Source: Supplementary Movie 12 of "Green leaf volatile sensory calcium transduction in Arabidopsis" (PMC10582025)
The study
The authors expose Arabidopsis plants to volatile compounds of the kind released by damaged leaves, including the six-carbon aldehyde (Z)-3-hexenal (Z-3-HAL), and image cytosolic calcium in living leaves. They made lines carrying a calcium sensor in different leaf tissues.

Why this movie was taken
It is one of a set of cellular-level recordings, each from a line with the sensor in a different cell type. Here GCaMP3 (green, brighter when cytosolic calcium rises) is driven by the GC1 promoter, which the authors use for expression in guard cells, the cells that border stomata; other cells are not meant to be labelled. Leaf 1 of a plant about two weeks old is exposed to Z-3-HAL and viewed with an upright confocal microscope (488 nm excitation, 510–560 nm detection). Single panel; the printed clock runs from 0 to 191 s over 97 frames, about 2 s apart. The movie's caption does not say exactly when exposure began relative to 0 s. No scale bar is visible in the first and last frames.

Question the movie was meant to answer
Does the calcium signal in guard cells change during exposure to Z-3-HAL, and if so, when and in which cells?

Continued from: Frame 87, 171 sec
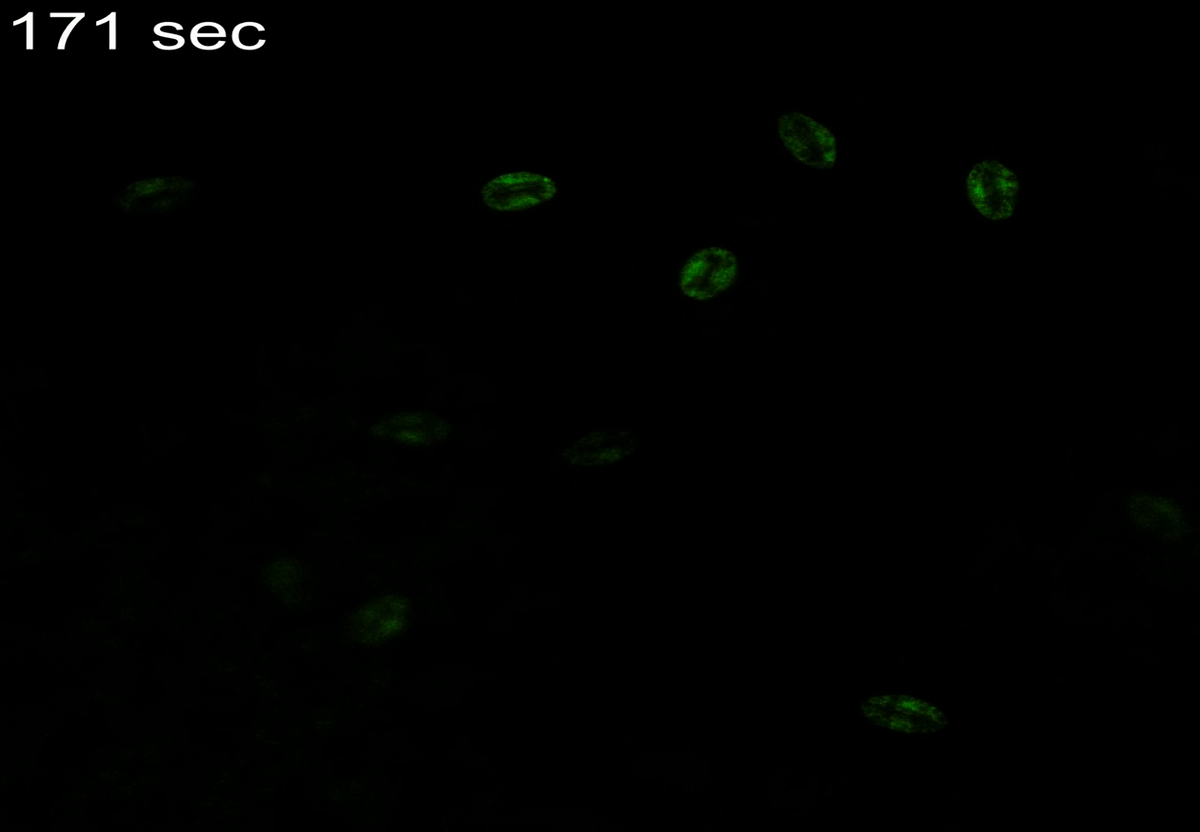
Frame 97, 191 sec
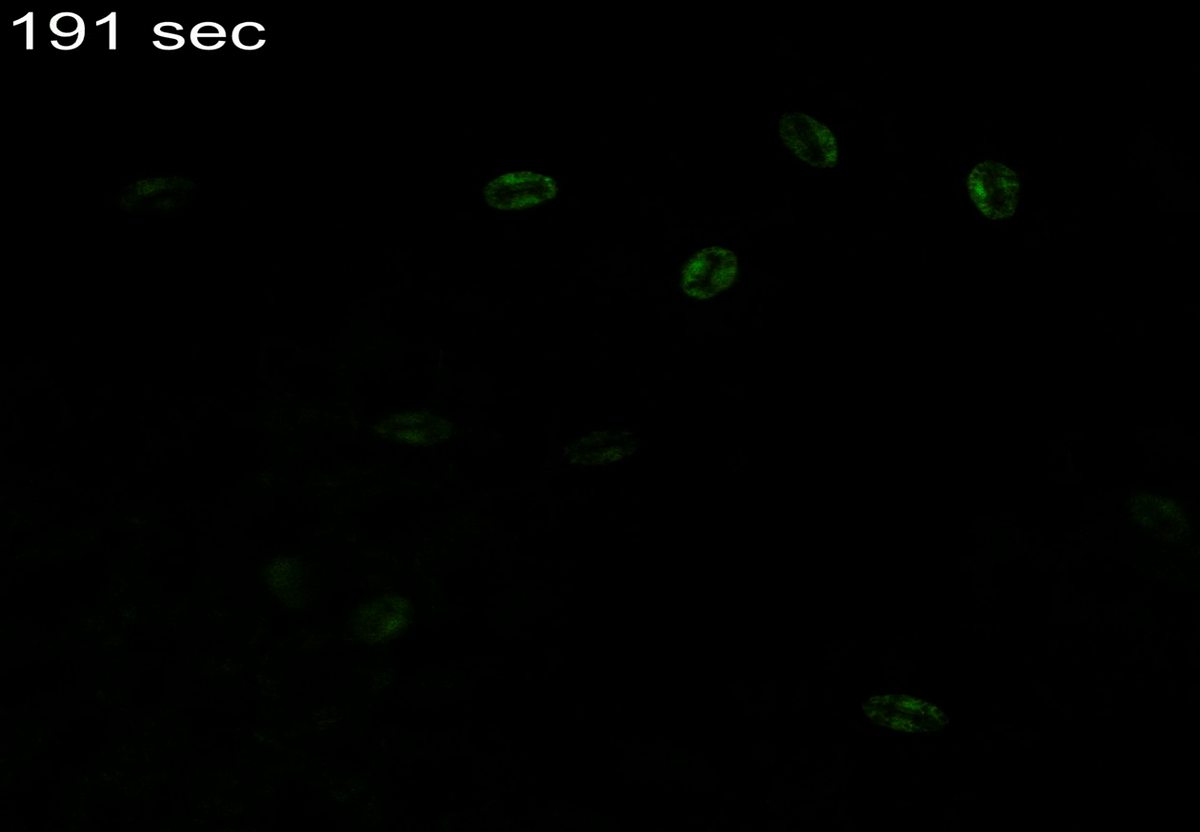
The guard cells end the recording in a slow, shallow recovery, with no clear new calcium rise in any pair. Over these 20 seconds the inner upper left, top, outermost upper left and upper right pairs each lose about a tenth or a little more of their GCaMP3 signal, and the pair nearest the centre dims slightly. The remaining pairs change little beyond flicker. Calcium removal probably still has a small lead over entry, but because these late losses are small and similar across pairs, bleaching is harder to exclude here than earlier. Faint outlines of the surrounding epidermis are also emerging around the lower-left pairs, which suggests the focal plane is drifting, though weak signal from other cells is possible.

Taken together, the movie shows one calcium rise in all eleven labelled pairs, beginning at about 59 seconds and passing broadly from the lower to the upper part of the field over some ten seconds. A quick partial fall and then a slow decline follow, and one pair rises a second time. Most pairs end at about two to three times rest. A vapour front or a relayed signal could set the order, but without the exposure time or an air-only control here, the delay and cause cannot be fixed from this movie alone. The pores still show no clear narrowing, so any closure would have to be slower or too slight to see.

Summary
Guard cells work in pairs around each stoma and set the pore width through turgor. In other work a cytosolic calcium rise activates anion channels that promote closure, although some stomata close without one (PMC6771588). For about 57 seconds the guard cells here stayed near low resting calcium. GCaMP3 then rose in all eleven labelled pairs, to about 6 to 11 times rest. The right-edge and brighter lower-left pairs left baseline first, at about 59 seconds; the other lower and central pairs followed at 61 to 65 seconds, and the remaining upper pairs at about 65 to 71. Peaks fell between 69 and 75 seconds in most pairs and at 83 to 85 in the top and inner upper left pairs. Calcium entry or release probably outran removal briefly. Several pairs then lost half of their rise within 8 to 14 seconds before a much slower decline. The elongated pair rose again between about 110 and 133 seconds. At 191 seconds most pairs were still about two to three times brighter than at rest, so recovery was incomplete. No pore clearly narrowed.

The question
The movie answers this partly. Guard-cell calcium does change, in every labelled pair, and the faint ones rise as much relative to rest as the bright ones: the outermost upper left pair gains more than eightfold by 75 seconds. The frames at 63, 67 and 75 seconds show lower pairs raised before upper pairs. The frames at 107 and 191 seconds show the slow decline. It cannot give the true delay, because the exposure time is unknown, or prove that Z-3-HAL was the cause, because there is no air control here. Before the rise several pairs dimmed by 10 to 15% and two faint ones by about a third, so focus and bleaching limit exact amplitudes, though not the rise itself.

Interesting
The order of onset has a spatial trend: the rise crosses the field from the lower to the upper pairs in about ten seconds, with a few seconds of scatter. The paper's mesophyll recording (Movie 13) also shows a rise crossing its field from one edge, but far more slowly. A vapour front, leaf geometry or a relayed signal could each cause this. I am fairly sure of the trend, not its cause. Reversing the vapour direction would test it.

Sister guard cells sometimes differ by a few seconds although they border the same pore, most clearly in the inner upper left pair, where one reaches half its rise about five seconds after the other. The two sisters end with similar fold rises, so they seem to differ in timing more than in strength. My confidence is moderate, because tilt matters. Z-stacks with a calcium-insensitive reference protein would help.

One pair alone shows a second rise, in both sisters. That could be a local calcium oscillation or a focus change, and the same reference protein would decide. The brightest patches often sit mid-cell beside the pore, but many are already the brightest places at rest, so they more likely mark the nucleus and thicker cytoplasm than a calcium source. Nuclear-targeted and nuclear-excluded ratiometric sensors could test this. Longer recordings with pore measurements would show whether closure follows.

